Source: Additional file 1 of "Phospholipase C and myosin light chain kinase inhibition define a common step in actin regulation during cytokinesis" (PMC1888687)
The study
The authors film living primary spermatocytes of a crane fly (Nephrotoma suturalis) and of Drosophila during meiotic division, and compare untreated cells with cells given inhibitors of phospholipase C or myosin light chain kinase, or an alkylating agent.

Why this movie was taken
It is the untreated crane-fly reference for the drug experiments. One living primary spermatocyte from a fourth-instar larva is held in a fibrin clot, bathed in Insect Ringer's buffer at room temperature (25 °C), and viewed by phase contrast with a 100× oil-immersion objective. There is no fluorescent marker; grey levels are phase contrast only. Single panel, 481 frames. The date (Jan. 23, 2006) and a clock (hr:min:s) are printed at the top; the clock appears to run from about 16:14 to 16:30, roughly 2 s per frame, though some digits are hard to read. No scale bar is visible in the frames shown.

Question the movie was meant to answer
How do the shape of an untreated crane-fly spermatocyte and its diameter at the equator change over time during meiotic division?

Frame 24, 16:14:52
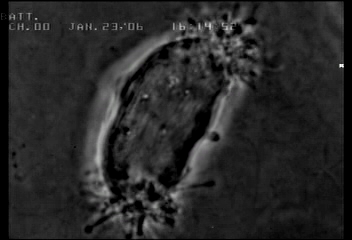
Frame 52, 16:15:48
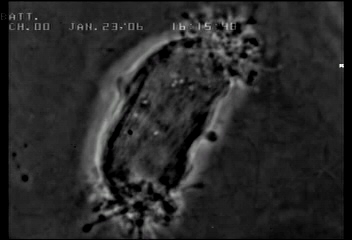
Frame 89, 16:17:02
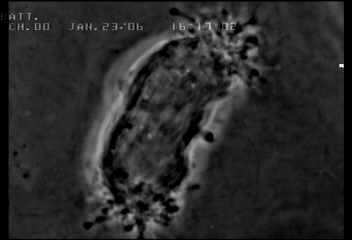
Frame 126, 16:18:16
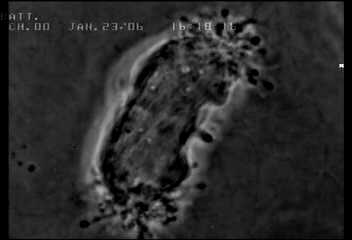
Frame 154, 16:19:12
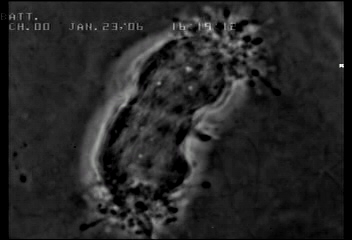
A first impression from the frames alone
The two flanks of the furrow take turns leading before one takes over. Seen: the leading flank changes repeatedly. The notch side draws in about twice as far by 16:15:48, the small-dark-body side leads by 16:17:02, the notch side folds in again by 16:19:12, and the small-dark-body side then does almost all the work. Total waist narrowing shows no visible pause. Inference: tension or myosin activity may shift around the ring on a roughly one-minute scale, or the ring may be sliding against uneven attachments. The earlier summary reports the late asymmetry but not this possible alternation, which a single diameter measurement would hide. The sampling is coarse and there is only one cell, so the alternation could be chance.

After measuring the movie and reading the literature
Furrow sides do not clearly take turns
In one dividing crane-fly cell the two sides of the furrow draw in unevenly and one side finishes the job, but frame-by-frame tracking gives no reliable sign, in this cell or in three others, that they repeatedly take turns.

The test that the idea needs, anti-correlated movement of the two flanks, did not support it. Labelled myosin would be needed for the mechanism and is absent.

I tracked both edges in every frame, with a second tracker as a check. The stage is stable and the poles drift sideways by at most 2 px.

Seen in this one cell: on clean lines the dark-body flank moves in without pausing, 1.8, 3.0, 3.0, 3.2, 3.0 and 4.5 px in the reader's windows. On lines crossed by the ridge and dark body the track is irregular, so steadiness is shown only beside them. The notch flank moves 7.7 px between frames 24 and 52 at the notch, then stalls; about 12 px nearer the upper pole most of its travel comes later. After frame 154 it nearly stops and the other flank finishes. 'Twice as far' by frame 52 is local to the notch: averaged across the waist, both flanks had moved equally (4.6 and 4.4 px).

Two separate folds are not proven. Half-travel times rise unevenly along the flank, and texture in the upper half moves about 8 px toward the pole, so one fold being carried or spreading is possible.

Averaged velocity correlations are -0.30 to 0.04 and not significant. Single lines range from -0.60 to +0.59. Against my reading, one line is nominally significant (p about 0.03), though re-tracking weakens it to -0.18. Injected antiphase motion of 1.5-3 px gave -0.58 to -0.91, but at 1.5 px significance was only borderline. Weak or brief alternation cannot be excluded.

Of three other cells measured, none shows repeated turn-taking. Two crane-fly cells before drug give averaged correlations of 0.61-0.88; both records are short and span furrow acceleration. The untreated Drosophila cell is strongly one-sided, about 28 versus 3-6 px, with at most one change of lead; its correlation depends on settings, from -0.60 (p = 0.03) to +0.35. A stronger value over the longer record was discarded because both flanks jump together.

The source paper plots total diameter only and says ingression continues unabated; its F-actin figure is a single time-point. The nearest paper opened describes unilateral furrowing in worm zygotes; another induces it by bead attachment. What is left as new is modest: the uneven timing of one flank in one crane-fly cell, cause unknown.

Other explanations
1. Repeated alternation of ring tension, about 5%. For: one line anti-correlated; one setting in file 2. Against: unstable across lines, trackers and settings; 0 of 3 other cells; the clean right flank never pauses.

2. One fold carried or spreading toward the upper pole, about 35% as an account of the left flank's timing (within the best explanation). For: later half-travel at higher offsets and about 8 px axial texture shift. Against: peak times look grouped rather than continuous. Not resolved.

3. Whole-cell rocking, under 5%. Against: pole drift at most 2 px and correcting it changes little.

4. Edge ambiguity, about 25% as a contributor. For: double dark bands, tracker band jumps, dark-body ridge. Against: two trackers agree on the early notch move and on the late stop.

5. Ordinary unilateral furrowing, with or without attachment: compatible with the best explanation. For: late takeover here, one-sided furrowing in file 2. Against: files 5 and 7 are not strongly one-sided (about 6.2 vs 6.5 and 8.0 vs 12.2 px). Mechanism untested.

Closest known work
PMC12013513 (passages opened), the nearest: unilateral furrow ingression in the C. elegans zygote, leading edge before lagging edge, anillin-dependent. Same: one side does most of the work. Differs: organism, labelled ring, persistent leader.

PMC10709429 (passages opened): cell contact or attached beads make ring closure asymmetric. Same: unequal closure. Differs: manipulated embryos; attachment is untested here.

PMC1888687 (opened): source; total diameter only.

PMC6063732 and PMC6803361: not opened, seen as abstracts only.

Left as new: only the per-flank, per-level timing in one crane-fly cell. No paper on alternating flanks appeared in the searches, which cover openly licensed titles and abstracts only.

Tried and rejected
Deepest-point tracking: r = -0.21 to -0.23, not significant; tip jumps between levels. Lead-change counts do not discriminate: 6-7 in unaltered data, 6 with injected antiphase. File 3 dropped for dropouts and few pre-drug frames. First pole-drift script failed, redone. First file 2 run gave r = -0.88 to -0.93, but the kymograph jumps on both flanks together near kept frame 70, consistent with a stage shift or refocus; restricted to earlier frames in a check. Axial cleft position was too erratic to use.

